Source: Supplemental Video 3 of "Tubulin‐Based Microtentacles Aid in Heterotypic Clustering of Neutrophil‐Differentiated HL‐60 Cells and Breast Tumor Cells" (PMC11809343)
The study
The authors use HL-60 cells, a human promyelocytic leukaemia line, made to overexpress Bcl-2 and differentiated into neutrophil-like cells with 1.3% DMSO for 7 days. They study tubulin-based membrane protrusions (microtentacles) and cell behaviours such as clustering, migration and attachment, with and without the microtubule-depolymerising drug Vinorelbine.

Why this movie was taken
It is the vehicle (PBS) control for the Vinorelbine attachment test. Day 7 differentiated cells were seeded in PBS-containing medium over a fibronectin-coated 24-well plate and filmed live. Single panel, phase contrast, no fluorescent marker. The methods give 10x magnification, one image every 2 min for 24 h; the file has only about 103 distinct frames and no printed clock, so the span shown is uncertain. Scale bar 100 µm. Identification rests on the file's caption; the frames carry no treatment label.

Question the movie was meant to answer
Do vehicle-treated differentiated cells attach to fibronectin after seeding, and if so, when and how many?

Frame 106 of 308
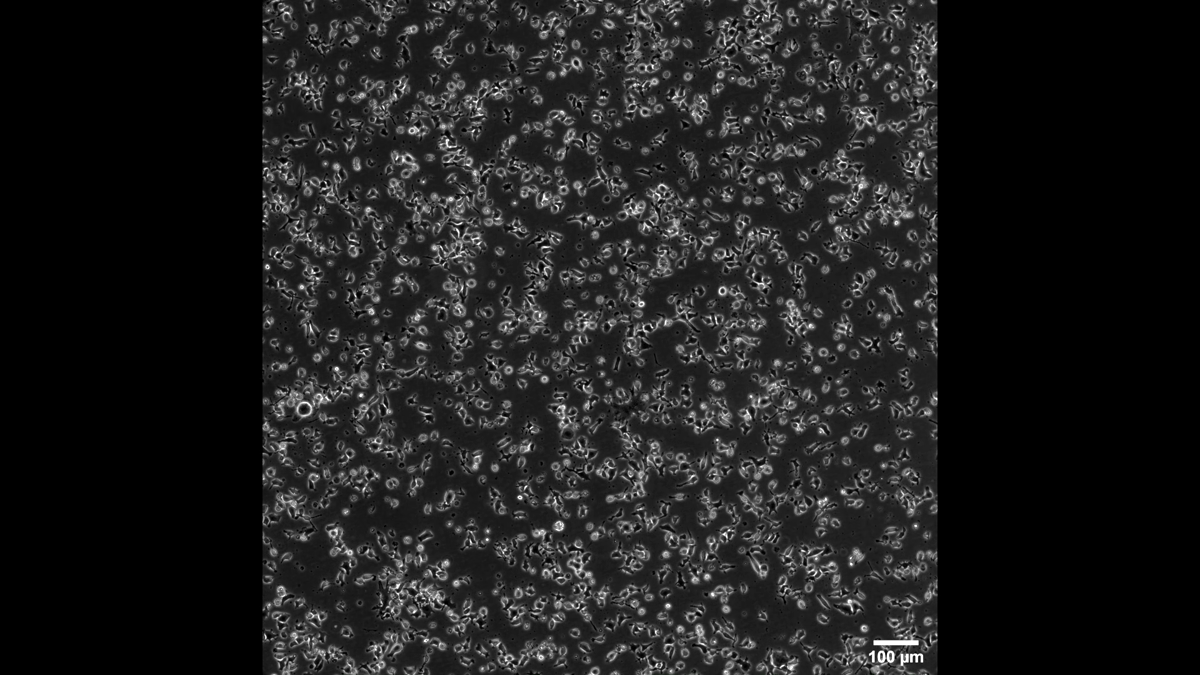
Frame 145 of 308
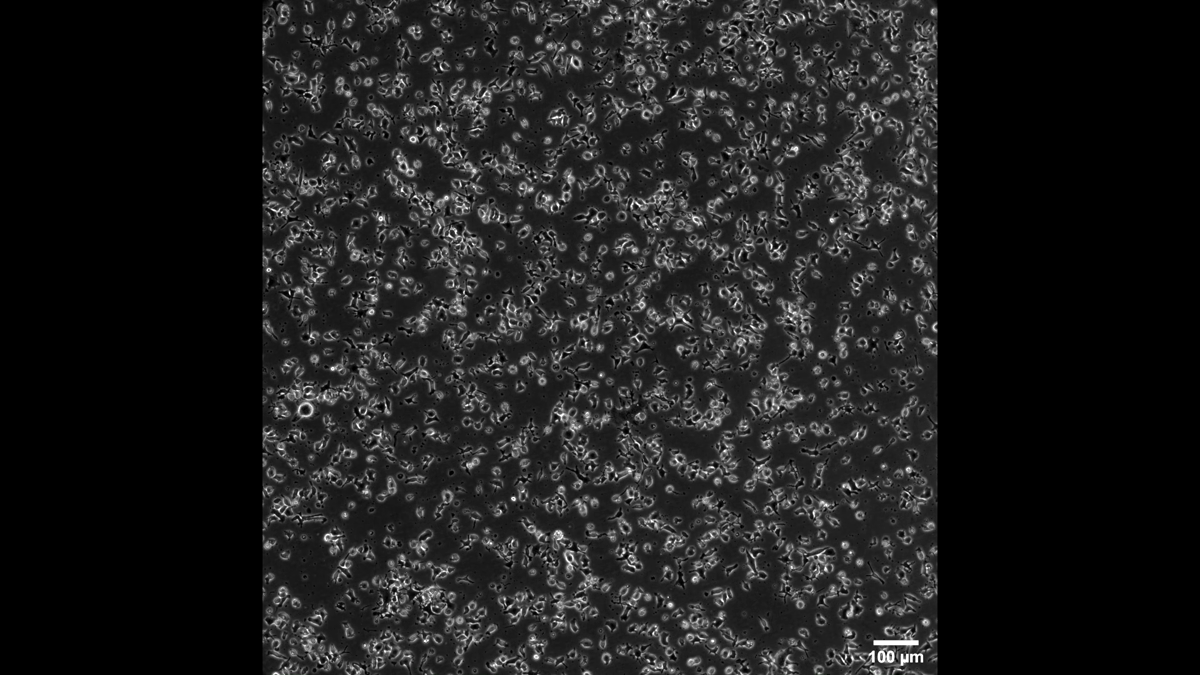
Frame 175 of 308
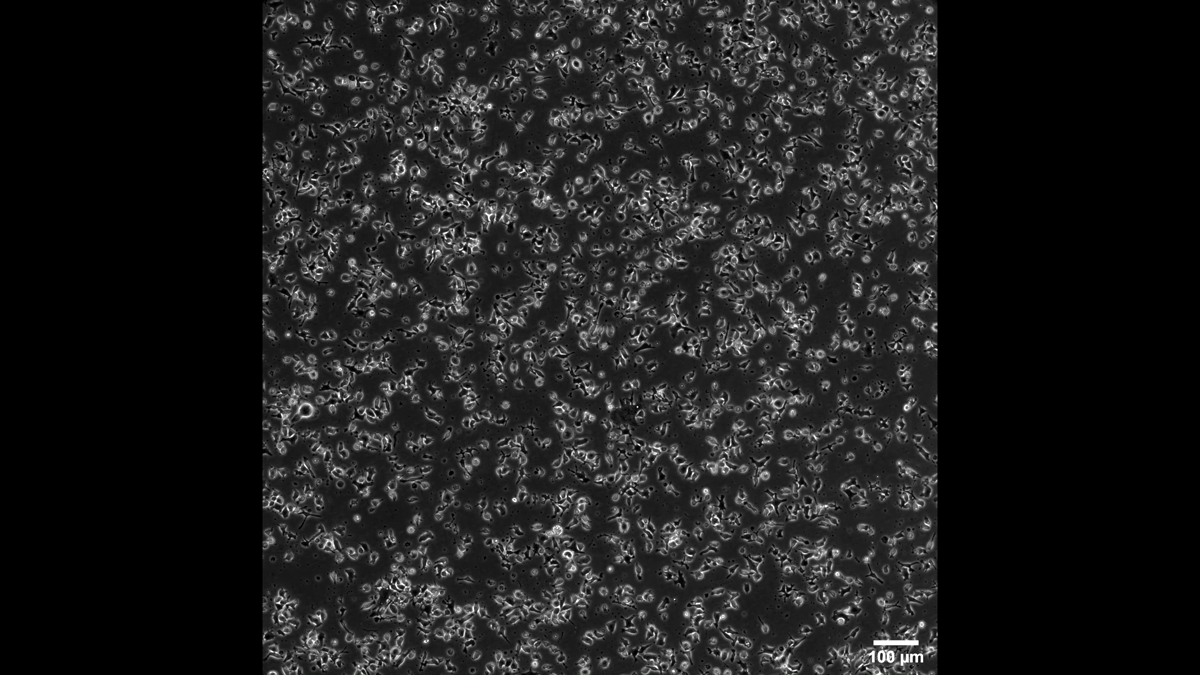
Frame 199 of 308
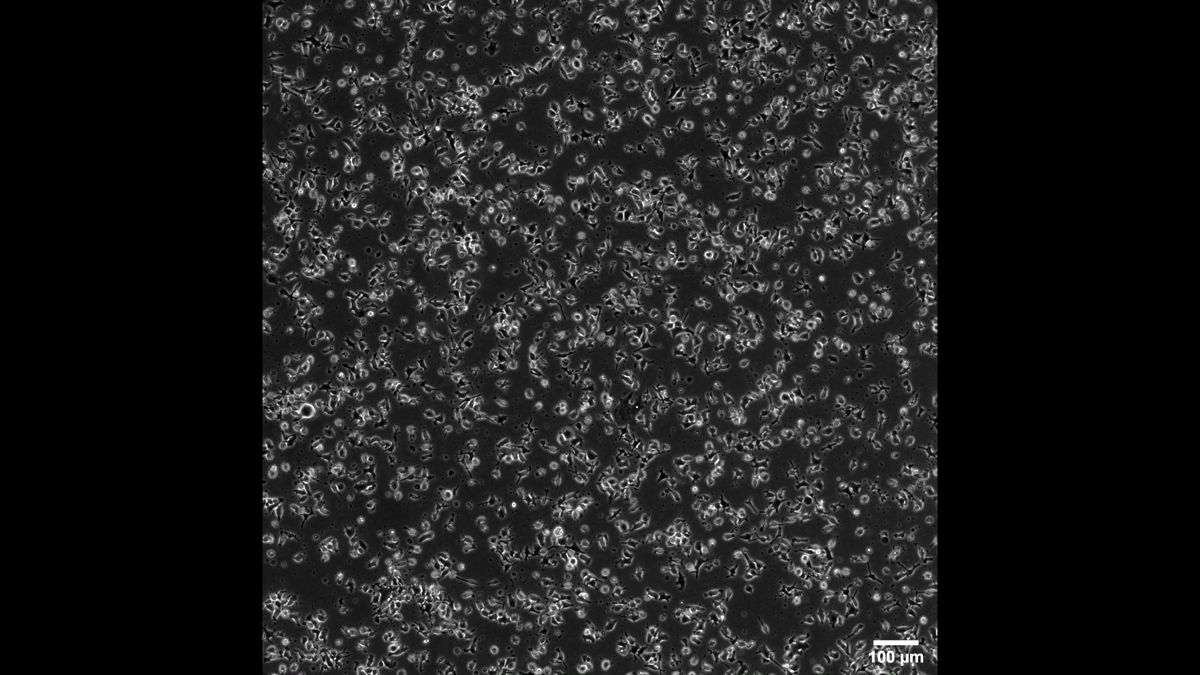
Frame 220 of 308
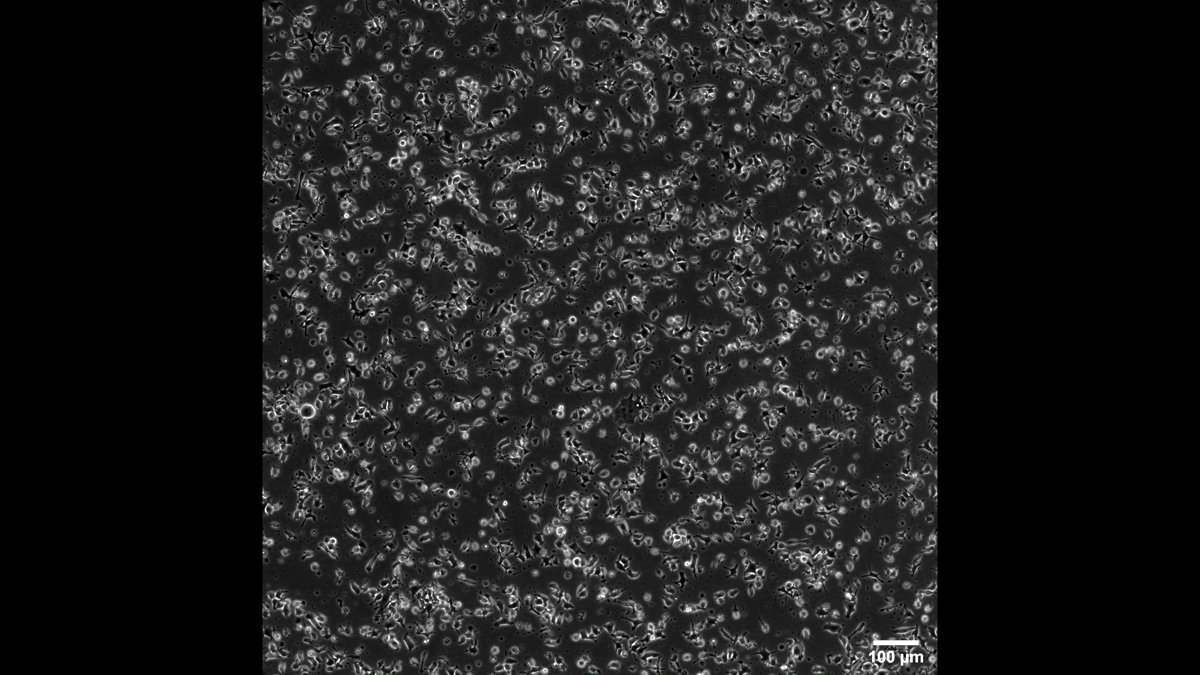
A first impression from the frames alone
A quiet, clumped, spread state gives way to a mobile, more evenly dispersed one without clear loss of cells. Seen: groups with wide gaps are conspicuous around frames 53-106, when image-to-image change is lowest. Afterwards exchange rises and the late field looks more even, while many dark pointed cells remain and round cells become commoner. The rise in movement begins before the round-cell minimum at about frames 175-187. Inference: remobilisation may come first and rounding later, so rounding could be a consequence of faster adhesion cycling and not of failing adhesion. A timed change in integrin affinity, conditioned medium, waning seeding stress or cumulative illumination could drive it.

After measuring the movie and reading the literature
Attached neutrophil-like cells pause, then start moving again
In one control movie and one repeat, neutrophil-like cells on fibronectin stand nearly still at roughly one hour and then move more and more without being lost from view, and the rise in movement starts before cells begin to round up; its cause is untested.

What would settle the cause could not be done here: adhesion was not measured, and there is no medium swap, staggered seeding, low-light run or temperature log. Three measurements also narrow the claim. The flattest cells hardly travel (0 of 217 cell-steps at the quiet point, 1 of 166 late). Undifferentiated cells, which do not attach, also move about twice as much late. Dispersal is gradual from the start and not significant quiet-to-late in the replicate.

What remains is clear. Differentiated HL-60 cells settle, spread and become almost motionless, then move increasingly while object counts stay at 833-902. Image correlation peaks at distinct image 32 (file frame ~97) and falls to the end. Cell-steps of at least 3 px rise from 87 of 4289 to 424 of 3395, within each of four brightness classes, so a changing mix of round and flat cells is not the whole cause. Drift, focus and light are steady, and steps share no direction. Late losses of 40% make speeds approximate.

Movement begins to recover before bright, round area does in 14 of 16 tiles, and in 16 of 16 in the untreated replicate. These tiles share a dish, so this is two movies, not 32 repeats. The order makes failing adhesion less likely as the first event. It does not show that movement causes rounding.

With Vinorelbine the turn comes earlier and stillness is poorer, as weaker attachment would give, but from one movie.

The paper contains part of this. Its attachment impedance peaks at about 1.2-1.5 h and declines, near the quiet point if images are 2 min apart, which is inferred. The authors a check h the peak of reattachment and show stills only to then. The supplementary graphs S7E and S8F could not be opened. Tracking and order of events are not reported in the passages read.

The nearest outside paper opened, PMC9054779, finds that fibronectin slows these cells and heat speeds and detaches them. It starts after the still phase. What is left as new is the timed standstill and release, and movement before rounding, in two control movies.

I commit to transient firm adhesion then faster turnover (about 50%), with a shared environmental change the main rival (about 30%). Integrin affinity, conditioned medium and light remain untested.

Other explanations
1. General environmental change (warming, stirring, evaporation, accumulated light), about 30%, raised. For: undifferentiated brightest cells 278/4723 to 523/4299 steps >=3 px; dHL-60 speed and detachment rise with temperature (PMC9054779). Against: rise is about 6-fold in main and 4-fold in the replicate and no common direction is seen. May account for part of the rise.
2. Failing adhesion, ageing or death, with loosened round cells jostled, about 10%. For: bright object fraction rises 0.47 to 0.62, the brightest move most (163/917), losses rise to 40%. Against: counts kept, movement onset leads in 14/16 tiles, dim classes rise too.
3. Secreted attractant or conditioned medium, about 10%. For: high density only (inference). Against: no common direction; local convergence not formally tested.
4. Focus, illumination, drift, repeated frames or new arrivals as sole cause, under 3%: tested and rejected.

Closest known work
Nearest opened: PMC9054779 (passages): random migration of dHL-60 cells; fibronectin lowers speed, heat raises speed and detachment. Differs: filmed after 1 h incubation and washing, so the still phase is not covered, and no change of speed with time after plating found in the passages read. PMC11809343 (opened, source): same cells, surface and impedance rise and fall; differs: no motion analysis. PMC2892486 (opened, passages): dHL-60 adhesion, spreading and migration on fibrinogen with fMLP, spreading at 30 min; no later remobilisation in the passages read. Abstract only: PMC7804120 (dHL-60 swarming), PMC7005776 (vinculin in neutrophil crawling), PMC7689246 (neutrophil impedance). Left as new: the timed stillness and release on fibronectin, and movement rising before rounding, in the few movies counted.

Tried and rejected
Drift, focus, illumination, repeated frames, late arrivals as sole causes. Dispersal as part of the switch. Changed mix of round and flat cells as the sole cause: movement rises within every class. My first wording that spread cells remobilise: withdrawn for the flattest cells, 0/217 to 1/166. Video 1 as a clean negative: it is not. Quadrat variance/mean: too noisy. Matching figure stills to frames for timing: image files not available to scripts. Supplement graphs: not viewable. Searches 24-26, 28-30, 33, 34 and 36 returned no report of this time course; they cover titles and abstracts only.

